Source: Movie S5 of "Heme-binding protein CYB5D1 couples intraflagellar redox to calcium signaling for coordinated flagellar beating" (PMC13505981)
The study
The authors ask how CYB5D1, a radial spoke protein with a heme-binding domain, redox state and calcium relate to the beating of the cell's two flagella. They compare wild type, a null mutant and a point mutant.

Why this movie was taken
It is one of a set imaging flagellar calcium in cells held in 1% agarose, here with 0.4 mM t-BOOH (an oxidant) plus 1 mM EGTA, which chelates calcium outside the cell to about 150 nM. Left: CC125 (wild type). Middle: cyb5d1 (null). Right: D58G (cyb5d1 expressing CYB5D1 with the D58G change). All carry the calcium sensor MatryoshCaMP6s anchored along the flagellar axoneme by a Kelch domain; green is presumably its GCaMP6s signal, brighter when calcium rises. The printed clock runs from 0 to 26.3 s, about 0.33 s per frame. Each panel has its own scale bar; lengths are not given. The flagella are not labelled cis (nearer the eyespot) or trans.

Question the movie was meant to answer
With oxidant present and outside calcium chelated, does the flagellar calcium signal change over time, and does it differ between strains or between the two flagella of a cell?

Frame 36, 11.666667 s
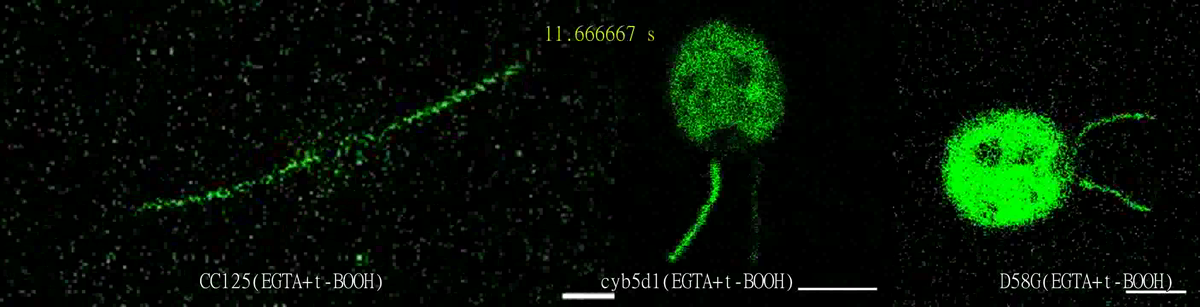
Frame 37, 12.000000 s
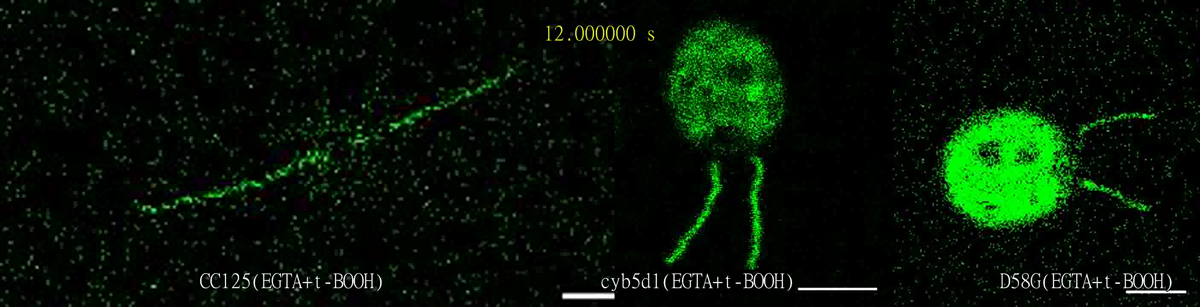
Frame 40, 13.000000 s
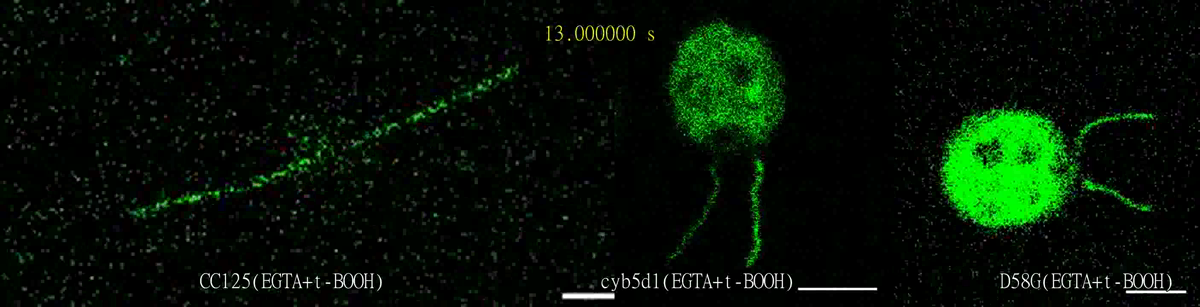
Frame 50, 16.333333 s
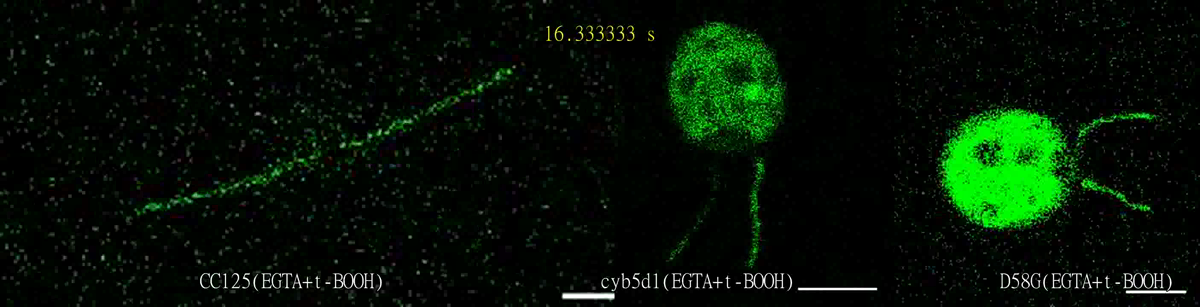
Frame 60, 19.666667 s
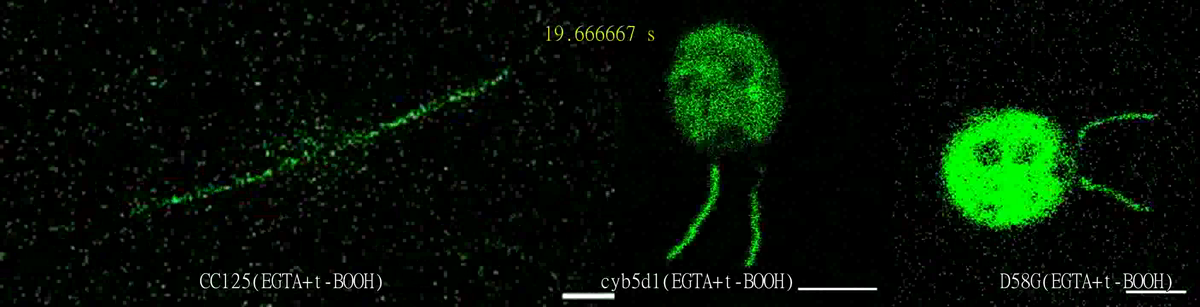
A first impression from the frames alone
First flagellum may drop beats of a clock it shares with its partner. Seen: the first flagellum fires at frames 36, 51, 60, 64 and 73, and the second at or next to each of these (37, 52, 60, 65, 74). Between 37 and 52 the second fires at 42 and 47 while the first gives no whole-length spike. The first's silence of 15 frames equals three of its partner's 5-frame cycles, and it shows a weak distal brightening at frame 47, together with its partner's spike. Inference: this could be skipped-beat locking, in which a shared voltage or basal signal reaches both flagella but the first sometimes stays below threshold. That would reconcile the close pairs with the second's solo spikes. Earlier lags (frames 19 to 22, 27 to 29) are looser, so locking would have begun around frame 36. Against it: other work cited in the notes found no correlation between partner flagella, and this is one cell with coarse timing.

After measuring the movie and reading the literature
Missed calcium spikes, coupling hinted, clock unproven
In one oxidant-treated mutant alga cell, one flagellum misses some of its partner's calcium spikes and fires its own 8 spikes late in the partner's cycle, which hints at loose coupling, but one shared clock with skipped beats is not shown.

No test of mechanism is possible here, the expected small responses at skipped beats are not consistently present (1 of 4), and the pattern was not reproduced in other null cells. What follows concerns one cell.

The spikes are real. I measured each flagellum in all 80 frames. The left fires at 14, 19, 27, 36, 51, 60, 64 and 73; the right at 8, 15, 22, 29, 37, 42, 47, 52, 56, 60, 65 and 75. The left is silent while the right fires at 42 and 47. The cell body is steady, and although the side panels freeze after about frame 61, this one does not. The right also fires alone at 8 and 56, and the left's opening spike has no partner for seven frames.

There is some evidence of coupling. All 8 later left spikes fall in the last part of the right's cycle or with its spike (p=0.010-0.045), so the phase is not uniform, as the reader's own refuting test would require. A right onset follows each within 0 to 3 frames (p=0.013 to 0.07 by null model).

A strict shared clock with skipped beats fares worse. Within one frame either way only 5 of 8 match (p=0.28). In the window from frame 36, permuting the intervals does as well 17-25% of the time. Distal brightening at 47 is real, but a larger one at 49 comes while the right is decaying, and there is none at 8, 42 or 56. Locking did not clearly begin at 36: the lag change is not significant (p=0.16), and phases were already clustered earlier.

Other null cells do not repeat it. With EGTA alone, one flagellum is silent through partner spikes at 37, 47 and 59 and then fires four frames after the last. Pooled over five null cells, 8 of 22 spikes are within one frame of a partner spike, against 7.8 expected. With oxidant alone one flagellum led in 4 of 5 pairs, but phase was not significant (p=0.31).

Fig S10B appears to plot this cell, the left as trans and the right as cis, silent gap included. The text reports oxidant synchrony with a slight delay, without EGTA. I found no phase or missed-beat analysis; main figures could not be viewed. Earlier work found partner flagella uncorrelated.

My conclusion: two unequal oscillators, loosely coupled in this cell, with trans missing some cycles. Many statistics were tried without correction, so independence remains plausible. The cause, whether voltage or a basal signal, is untested.

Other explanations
1. Independent oscillators, order by chance: about 30%. For: the pooled null result; S2 (EGTA) flagellum silent from 29 to 63 while its partner fires at 37, 47 and 59, lags after partner 7, 2, 4, 0; local L events at 12 and 49 with no partner spike; two published reports of uncorrelated partners. Against: the S5 phase clustering (p=0.010-0.045).
2. Skipped-beat locking to a shared clock, the reader's: about 17%. For: the same phase clustering, and late L intervals 15, 9, 4, 9, near 3, 2, 1 and 2 R cycles. Against: early interval of 5 frames is not a whole multiple of R's 7; in frames 36-80 the 0-1 frame test gives p=0.024 only if the weak R event at 70 counts and the last onset is moved to 74, otherwise 0.07; holding the first spike and permuting intervals p=0.17-0.25; no consistent subthreshold response. Simulated perfect skip locking was detected 98% of the time by a circular-shift 0-1 frame test; the real train gives p=0.10-0.14 on that test.
3. L triggers R: about 2%. R's intervals are not shorter after an L spike (7, 7, 7, 8, 5, 4, 5, 10) than without one (5, 5, 4), and R fires alone.
4. Focus, bleaching or frozen frames: about 1% for the silent gap.

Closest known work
Nearest: PMC13505981 (source, opened): plots what appears to be this cell and reports oxidant-induced synchrony with a delay. Left as new: only the phase preference with missed cycles under EGTA, in one cell.
PMC9891718 (opened passages): flagellar GCaMP; spikes not Poisson and more regular; no correlation of Ca2+ influx between the two flagella of a cell. Differs: no oxidant or cyb5d1.
PMC5111745 (opened passages): hypo-osmotic flagellar spikes do not routinely coincide; cites large cytosolic elevations that raise both flagella together (Wheeler 2008) and independent events (Collingridge 2013); neither cited paper opened.
PMC3973360 (abstract only): lag, lock and slip in flagellar beating, not calcium.
Searches for skipped-spike calcium locking between partner cilia found no match, within open PMC titles and abstracts.

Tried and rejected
Symmetric +/-1 frame coincidence p=0.28-0.40. Zero-lag r=-0.01. Responses at missed beats: prox p=0.93, mid p=0.82, distal p=0.26. Lag tightening at 36 p=0.16. Pooled null cells: 8 of 22 within 1 frame (7.8 expected), 13 (12.6) within 2, 17 (15.8) within 3. Phase in other null cells: S2 0.20-0.29 (n=3, p=0.05, opposite order to S5), S3 p=0.31, S6 p=0.65. The null panel in S3 is nearly frozen at frames 58-60. Tip-first rises: fit raster timing. WT + t-BOOH is visibly in step (r=0.56), a visible positive for zero-lag correlation; the shift test cannot judge it (p=0.94) because both trains share one regular period. D58G and untreated WT traces too noisy or moving to time. My first reading, that the phases were not informative, was withdrawn after testing them.

